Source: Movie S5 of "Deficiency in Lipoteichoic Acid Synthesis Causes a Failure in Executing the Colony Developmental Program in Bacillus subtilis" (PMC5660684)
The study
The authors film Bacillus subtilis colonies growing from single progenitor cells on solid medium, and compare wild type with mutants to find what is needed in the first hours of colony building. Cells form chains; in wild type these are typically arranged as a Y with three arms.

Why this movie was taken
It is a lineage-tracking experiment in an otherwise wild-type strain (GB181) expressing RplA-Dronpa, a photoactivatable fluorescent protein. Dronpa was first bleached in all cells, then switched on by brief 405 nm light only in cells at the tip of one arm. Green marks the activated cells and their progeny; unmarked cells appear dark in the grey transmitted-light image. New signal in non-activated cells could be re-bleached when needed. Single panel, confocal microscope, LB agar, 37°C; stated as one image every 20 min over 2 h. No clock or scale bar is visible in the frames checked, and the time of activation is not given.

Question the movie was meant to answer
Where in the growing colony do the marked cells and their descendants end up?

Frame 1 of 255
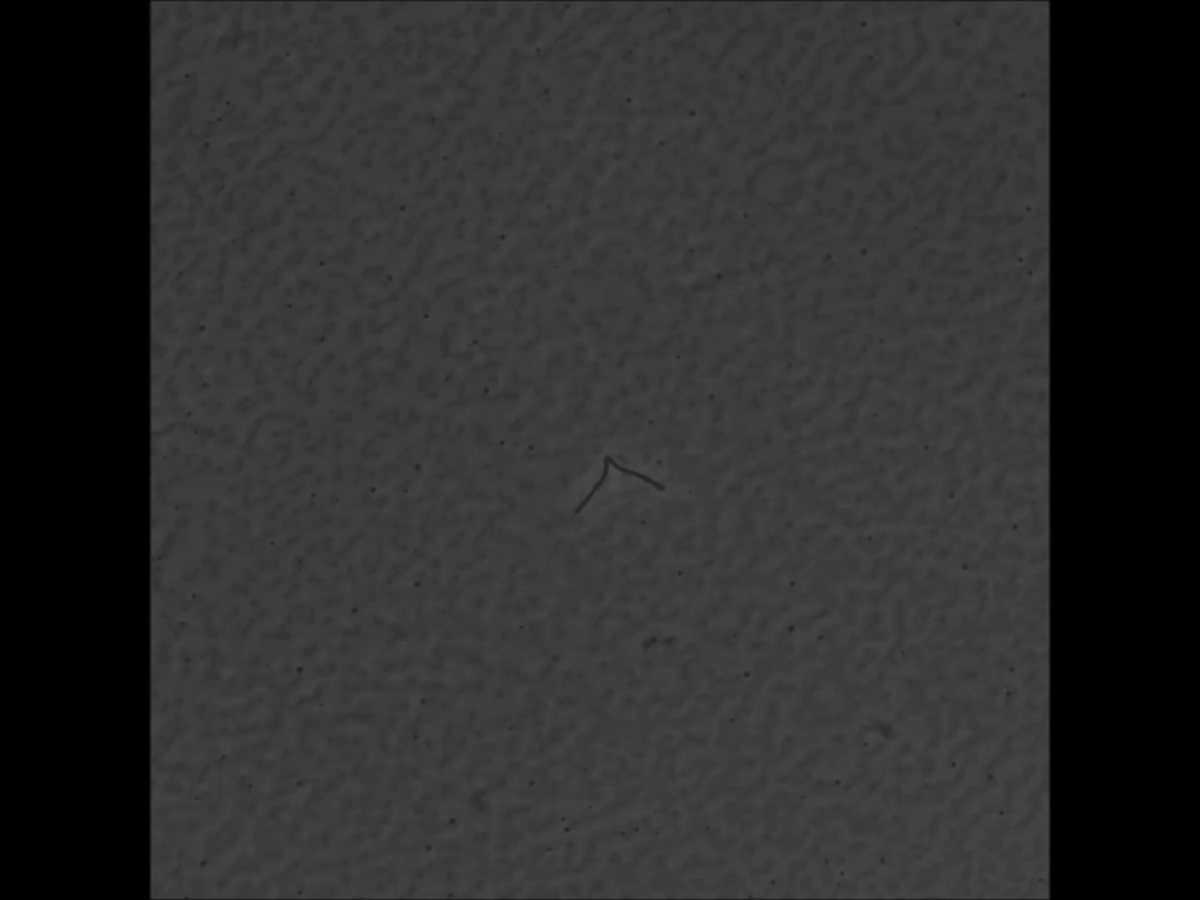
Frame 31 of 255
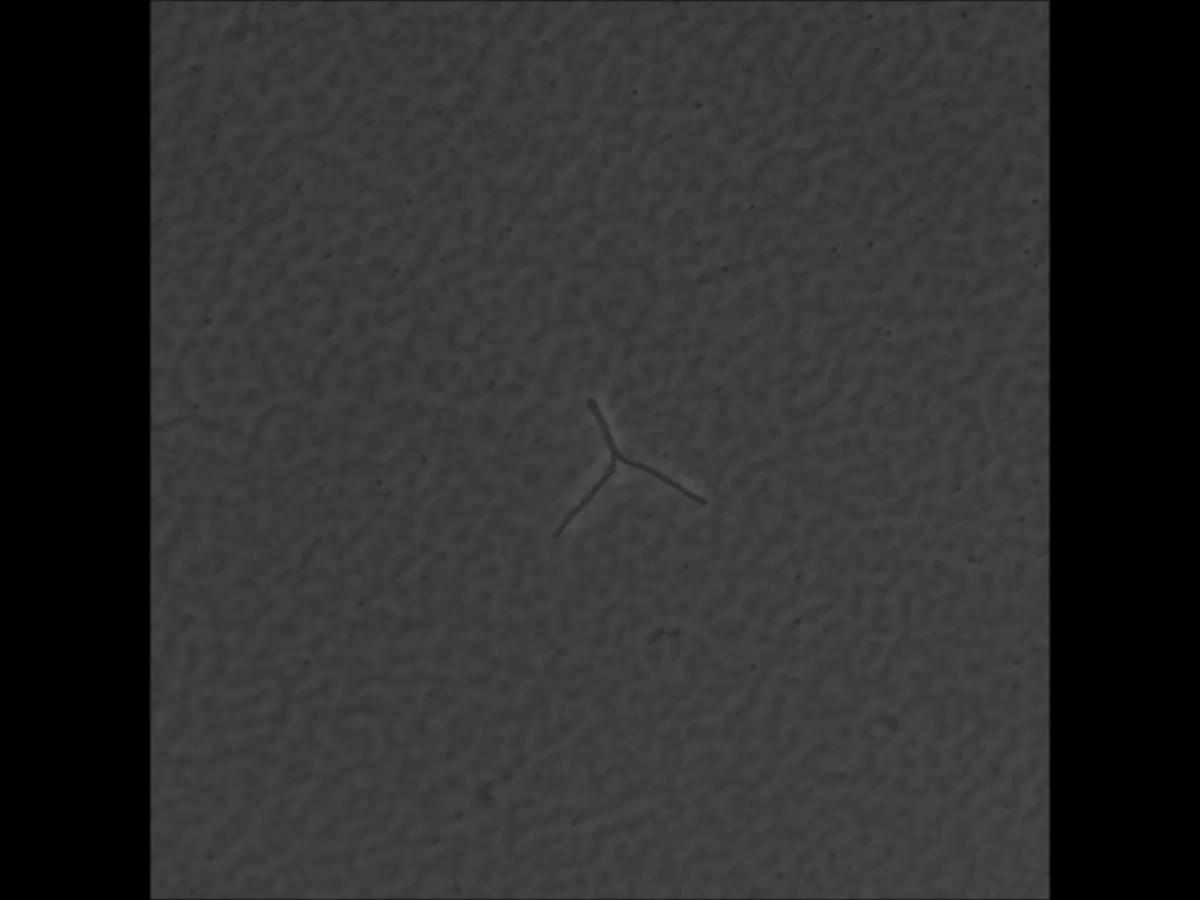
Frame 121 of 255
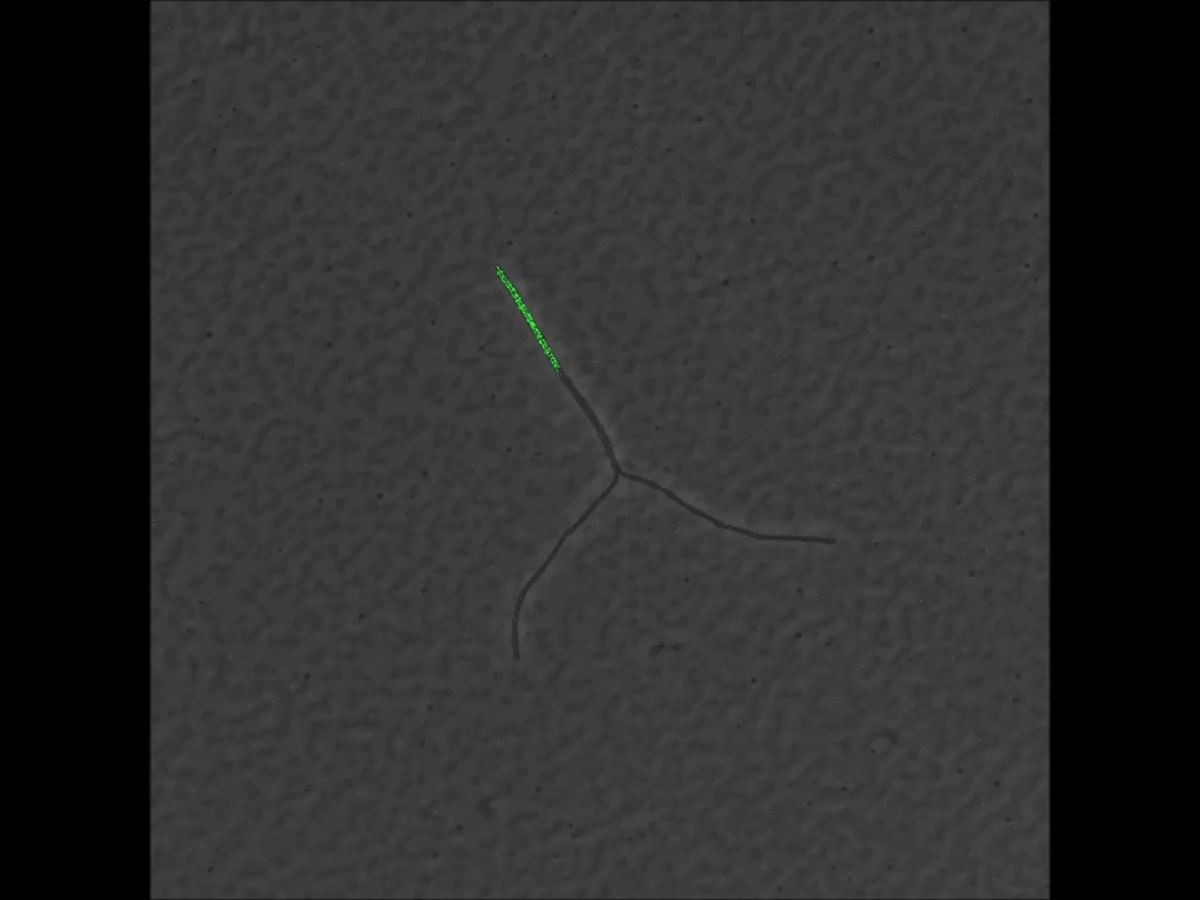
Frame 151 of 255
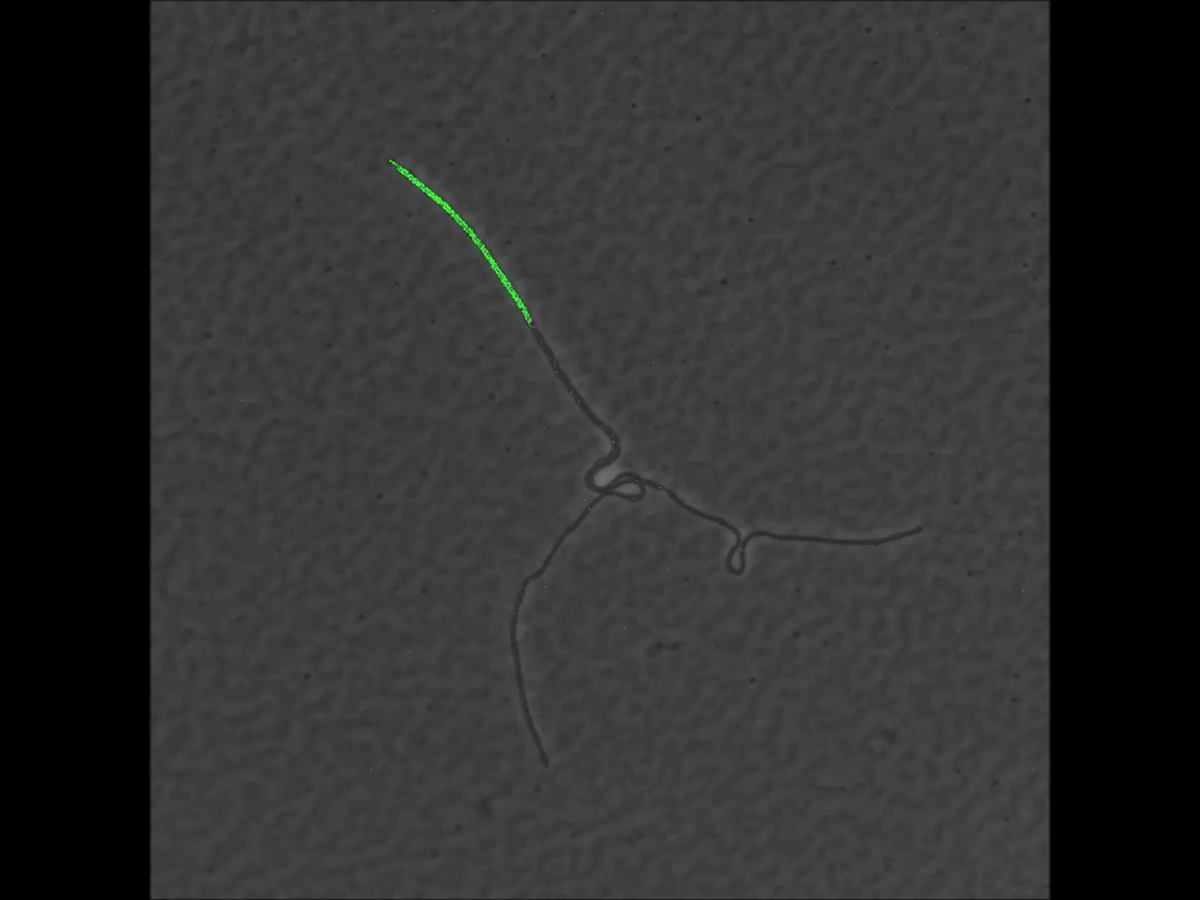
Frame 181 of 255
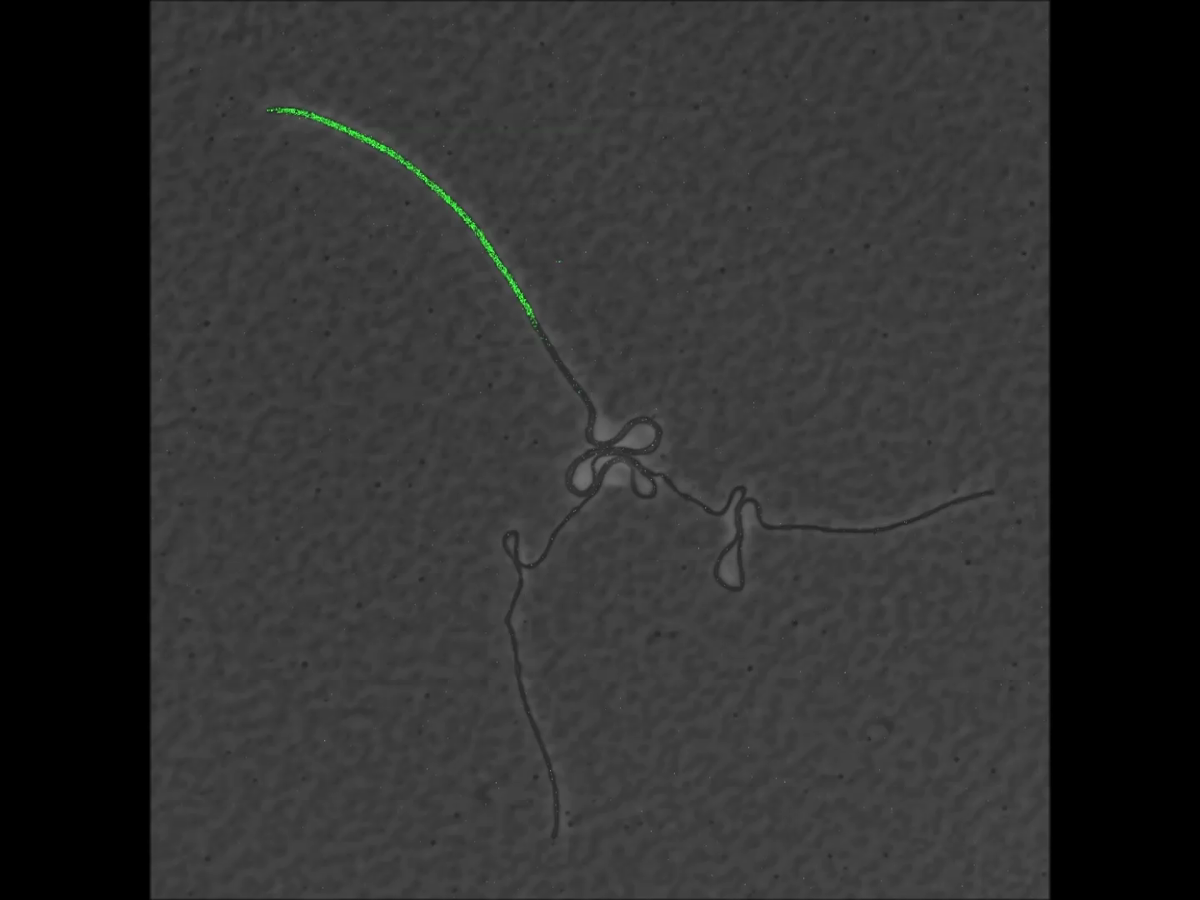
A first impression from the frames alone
The leading marked cells probably descend from the middle of the founder chain. Frames: at frame 1 the clone is a two-armed chain with one sharp bend. By frame 31 the third arm projects from that bend, thicker than the others, and later its tip narrows. Inference: if the chain broke or folded at the bend and both sides slid out together, the arm is two strands side by side, each continuing into a different older arm. Its tip cells were then the most central cells of the founder and became edge cells. The marked block would hold two lineages, and the Y would be two chains lying partly together. Edge fate would then follow current position beside a free end or fold, not descent from an original chain tip. The notes infer pairing but not this inversion of centre to edge.

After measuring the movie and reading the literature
Third arm leaders probably came from chain's middle
In the one young Bacillus colony filmed through this step, a third arm made of two strands appeared at the middle of the founding chain, so the cells leading that arm probably descend from the chain's centre; the cells were not marked at that step, so this is inferred.

What is missing comes first. No movie marks the cells at the bend before the third arm appears, and the step is caught in one colony only, between two images. The claim that the leading cells came from the centre is therefore inferred.

A Bacillus subtilis founder grows into a chain and then a Y. In Movie S5 the chain is first bent at its midpoint, with halves of 61.0 and 61.8 px. In the next image a third arm stands at that bend, while the two old tips lie further out. The third arm is wider in four of four images measured and later divides at the junction into two thin strands, each running to an older arm. Cells marked at its tip then grow into a block that lengthens from 34 to 381 px.

A paired arm is seen in five of five Y colonies assessed, counting this one. Wild-type S2 gives the best strand count: double signal in five of five images. S6 opens into two marked strands. S8 and S1, both mutants, are cruder cases. If the third arm is two strands continuing into the old arms, its tip was the chain's middle.

Whether the chain broke or only folded is less secure. The first reader's narrowing tip does not survive a control: the inner edge of the green block tapers in the same way. A one-strand tip, expected from offset broken ends, is clear in one of five S2 images. The authors do state that the chain breaks in the middle. Both versions put central cells in the lead, but only a break makes two separate chains. Darkness ratios below two, and an arm 1.4-1.5 times longer than even sliding predicts, remain unexplained.

The authors already report the break, the Y and a 'double chained arm'. Figure 5A shows this movie without saying which cells founded the arm. Their Figure S6 and Discussion place the oldest cells at the tips of extending chains. If the reading here is right, that can apply only to the two original tips, and the arm they tracked is an exception. I did not find this stated, but their 2016 paper could not be opened. PMC6533293, which follows chaining cells from one bacterium, slowed growth to eliminate breakage.

The mechanism is largely published and the centre-to-edge swap is a modest corollary. Marking bend cells before the Y forms, with images every minute or two, would settle both descent and break against fold.

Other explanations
1. Unbroken hairpin fold at the bend: still puts central cells in the lead, so centre-to-edge survives but two separate chains do not. For: S5 tip is not measurably single, and 3 of 5 S2 images show no one-strand tip. Against: S2 frame 61, and the authors' statement that the chain breaks. 0.17.
2. True branch or one thicker strand: S5 darkness ratio of only 1.2-1.5 would allow it. Against: splitting into two strands in S5 and S6 and doubled S2 signal. 0.02.
3. An original outer tip turned back into the third arm: against, both old tips lie further out along their old directions, but the gap is unobserved. 0.02.
4. A second founder or chain joined the bend: none seen nearby at frame 1. 0.01.
5. Focus or optics: arms share each image and the difference holds in 4 of 4 images and in fluorescence in S2. Under 0.01.

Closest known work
Nearest opened: PMC5660684, the source paper. Same: midpoint break, Y, double-chained arm, tip cells extending the arm. Left as new: only the inferred central descent of the third-arm tip cells, and that this conflicts with the oldest-cell-at-tips model.
Mamou et al. 2016: not found in the open collection, not opened; may already describe this.
PMC6533293 (opened, passages): chaining B. subtilis from single cells buckles locally; growth was slowed to eliminate chain breakage, so no broken-end Y is described in the passages read.
PMC4403855 (opened, passages): folded bundles push outward as loops at colony edges, so mid-chain cells can lead; late, many-stranded, no chain break.
PMC5856753 (not opened, abstract): polar adhesion drives daughter-cell rearrangement in E. coli and P. aeruginosa microcolonies; other organisms and mechanism.

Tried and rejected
Measurements against the reading: S5 tip taper matches the inner-edge control, so I withdraw it as evidence of free ends. S5 darkness ratio 1.2-1.5 and S6 about 1.5, below 2. One-strand tip clear in only 1 of 5 S2 images. S8's double arm shows no one-strand tip at frame 46. Third-arm length 1.4-1.5 times the even-sliding prediction.
No clean negative: ΔltaS S1 has a paired arm with two offset ends at frame 46, although the paper reports no evident breakage; a fold elsewhere was not excluded.
Rejected measures: red-channel width under green; automatic S5 grey mask, which fragmented. Not attempted: growth of marked block against whole colony, because loops hide length. Figure 5A labels (activation, 15, 30, 60 min) do not match the stated 20 min interval, so no rates are given.

